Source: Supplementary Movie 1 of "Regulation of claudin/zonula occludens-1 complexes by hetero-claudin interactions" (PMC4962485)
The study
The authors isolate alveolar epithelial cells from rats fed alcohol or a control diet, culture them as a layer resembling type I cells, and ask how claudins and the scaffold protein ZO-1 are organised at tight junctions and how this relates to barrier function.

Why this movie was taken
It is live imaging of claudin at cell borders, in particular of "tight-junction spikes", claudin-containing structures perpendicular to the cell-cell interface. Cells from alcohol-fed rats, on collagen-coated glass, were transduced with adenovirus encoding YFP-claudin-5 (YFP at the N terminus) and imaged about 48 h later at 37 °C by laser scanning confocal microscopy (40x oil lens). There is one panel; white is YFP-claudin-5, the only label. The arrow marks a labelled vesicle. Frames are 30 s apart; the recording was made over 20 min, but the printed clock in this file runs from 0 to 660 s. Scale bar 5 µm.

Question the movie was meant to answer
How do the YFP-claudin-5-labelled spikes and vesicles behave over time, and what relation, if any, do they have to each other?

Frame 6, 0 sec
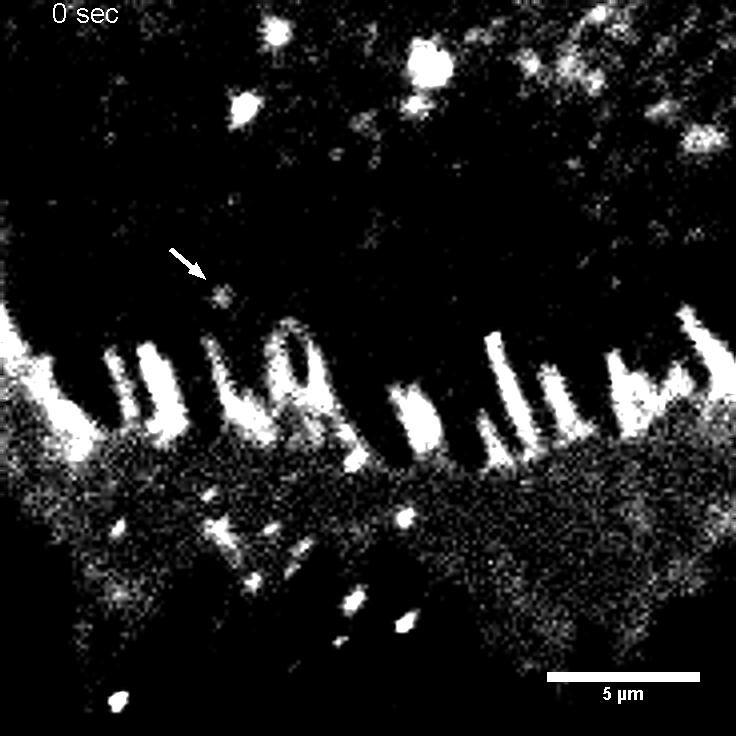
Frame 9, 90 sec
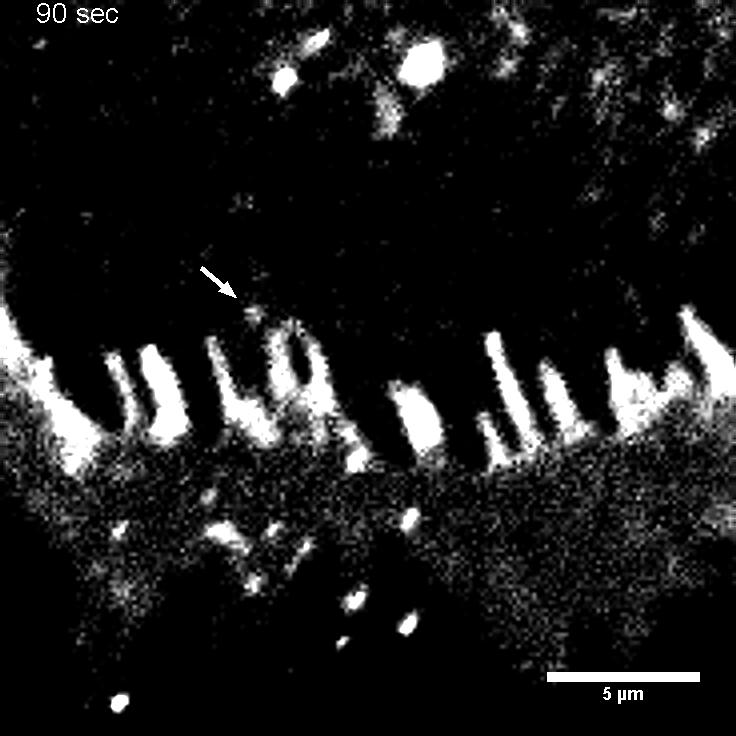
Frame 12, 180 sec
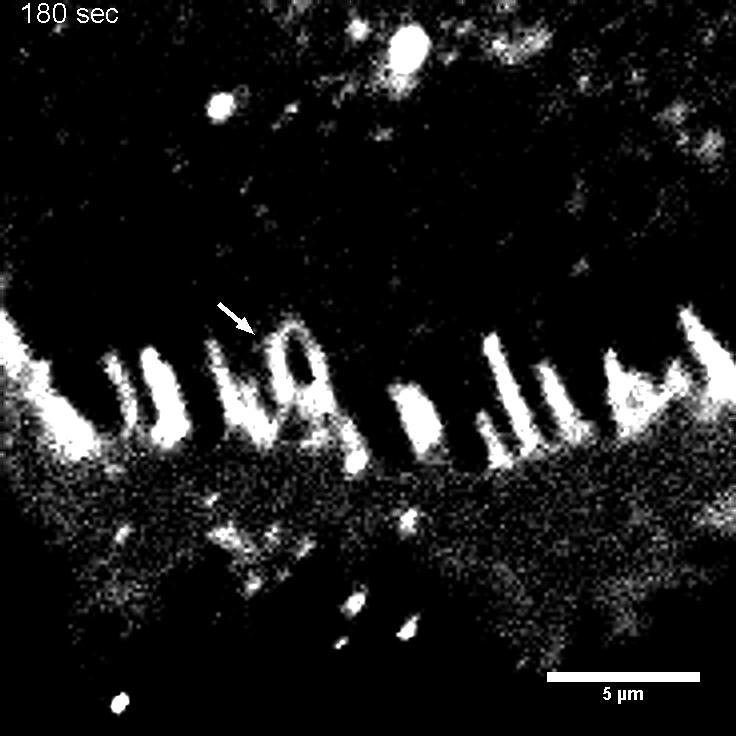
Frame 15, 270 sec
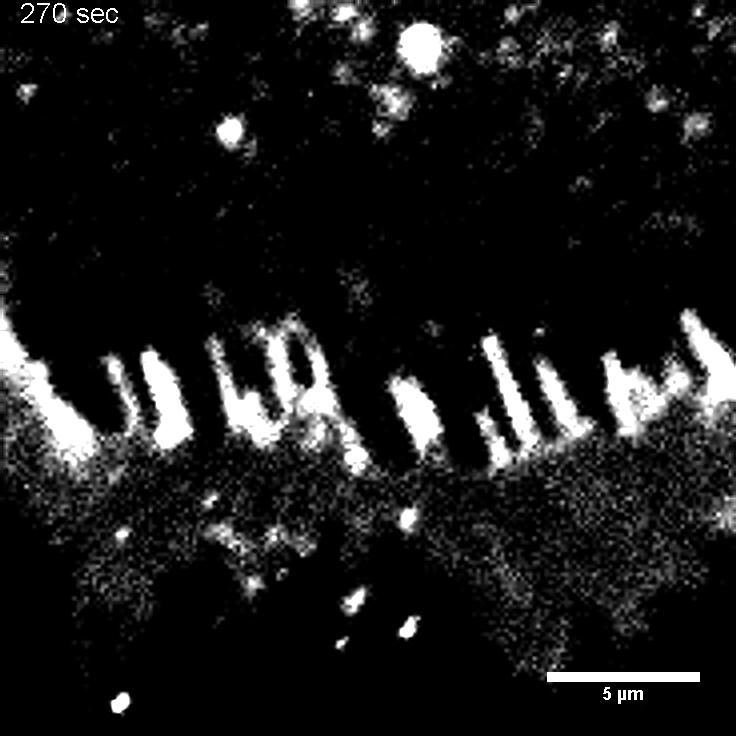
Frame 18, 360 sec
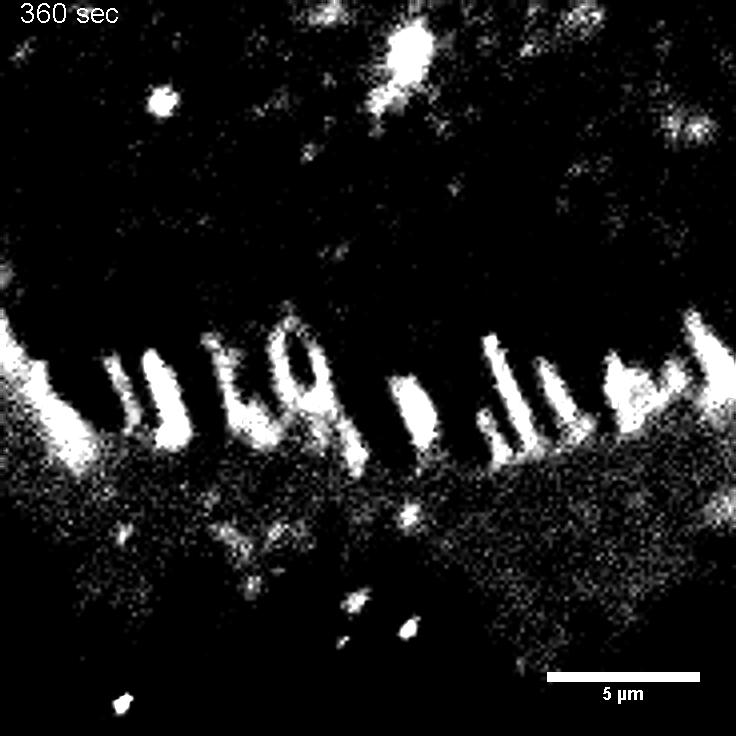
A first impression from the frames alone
Two vesicles about 7-8 min apart approach the same loop shoulder: possible spike-to-spike relay. Seen: the first vesicle reaches the loop by 150 s, and the body that leaves the slender spike at 600 s moves toward the loop at 630 s and nearly stalls beside it at 660 s. Signal also comes and goes on the loop shoulder at 240-300 s and between the two spikes at 330-450 s. Other spikes show little comparable traffic. Inference: the loop may be a local capture site, passing claudin-5 between neighbouring spikes without a trip to deep endosomes. Two approaches could be chance.

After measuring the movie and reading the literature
Claudin bodies near two spikes; hand-over unproven
In one film, one claudin-5 body merges optically with a looped spike and about eight minutes later another leaves the slender spike beside it and drifts toward the loop, but the film ends before it arrives, and clustering at this site is too thinly sampled to show a hand-over between spikes.

The test this idea most needs, following claudin from one spike into the next, cannot be run with one label, and the second vesicle does not arrive before the film ends. A relay is therefore not shown.

Claudin-5 at this border of alveolar cells forms a row of spikes. Two bodies were tracked. One comes from 2.05 µm away into contact with the loop between 0 and 150 s. Random steps of the same sizes seldom do this (0.9% reach the loop within five steps; 2.7% travel as far), so some direction or attachment is plausible. The other detaches from the slender spike at 600 s, moves 0.67 µm and then 0.10 µm, and remains 0.98 µm from the loop. So 1 of 2 reaches it. The second is about 1.2 µm from the first landing point, and its slow last step is not a proven stall: the first body also slowed to 0.24 µm before continuing.

The signal between the spikes at 270-390 s is present. This gap fluctuates while three other dark gaps stay nearly black. Counting sightings, 8 of 10 lie here, but these repeat the same bodies. Counting bodies, it is 3 of 5, or 2 of 4 without one faint dot, which chance could give (about 0.09 and 0.5).

In the interval the printed figure skips, the slender spike is thinner when the gap is brighter (r -0.80), whatever threshold is used. Allowing for my choice of interval, p is 0.12, and the loop's flank changes with the gap too (r 0.92). Docking and undocking is one reading; folding of both spikes is another.

In Movie 2, claudin-18 at one head joins and leaves repeatedly by eye, but no passage between spikes was seen. My detector missed most of those head events and found nearly static bodies by the left-hand spikes, so it cannot show absence.

The paper prints both events in the same box as fusion and budding. The supplementary pages viewed show spike morphology only. Claudin recycling and claudin-5 uptake into neighbouring cells are established. What remains new is a description, at one pair of spikes in one film, that both events share a site and that the second body heads part of the way to the loop. Photoconversion in the slender spike with faster, unsaturated three-dimensional imaging would test exchange.

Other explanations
1) Directed relay with the loop as capture site, about 8%. For: random walks rarely reproduce the first body's arrival (0.9% within five steps). Against: 1 of 2 bodies arrives; the first body's origin is unseen; 10% of two-step walks approach the loop as much as the second did, and long walks from its start touch the slender spike first in 33% and the loop in 29% because these are nearest. Needed tests: cargo tracing (photoconversion) and a longer film; neither can be run here.
2) Folding or side branches of the two spikes, or focus change, about 20% for the intermediate signals. For: at 360-510 s the body looks like a side bulge of the slender spike; the loop flank changes together with the gap (r 0.92); the loop lengthens. Against: clearly detached bodies at 0-120 and 600-660 s; tall and thick spikes do not follow the gap at 330-510 s (r 0.22, 0.01), although at 0-300 s the thick one does (r -0.63).
3) Noise: excluded for the two main bodies (smoothed peaks 91-241 on near-black background), possible for faint shoulder flicker and the 480 s dot (peak 79). Clipping prevents mass balance.
4) Chance double visit by unrelated vesicles: not excluded, and part of the best explanation.

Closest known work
Nearest: PMC4962485 (source, opened in part), same two bodies, same fusion and budding. Left as new: only that both events and the intermediate signal lie at one pair of spikes, and the second body's partial approach to the loop. PMC5557494 (opened in part): claudin-5 cross-over endocytosis into neighbouring cells and on to lysosomes; no return to a nearby junction site. PMC3291620 (opened in part): claudin-1/-2 endocytosed and recycled in MDCK cells by biotinylation; no local live tracking. Other searches returned no title or opening describing local spike-to-spike passage; weak evidence of absence.

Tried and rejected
Drift and repeated frames: rejected as causes. All-rim event count: unusable, counted spike edges. Detached-body count: useful only after discarding cluster fragments by eye. Spike-gap alternation as proof of docking: withdrawn, selection-corrected p 0.12; whole-movie r -0.39 is matched by a control spike (-0.37), and 0-300 s shows none (-0.17). Clustering as a statistical claim: withdrawn at body level. Same detector in Movie 2: missed most head events, so no negative is drawn. Mass balance in the loop: impossible, spikes saturated. Cargo tracing and a longer film: cannot be run.

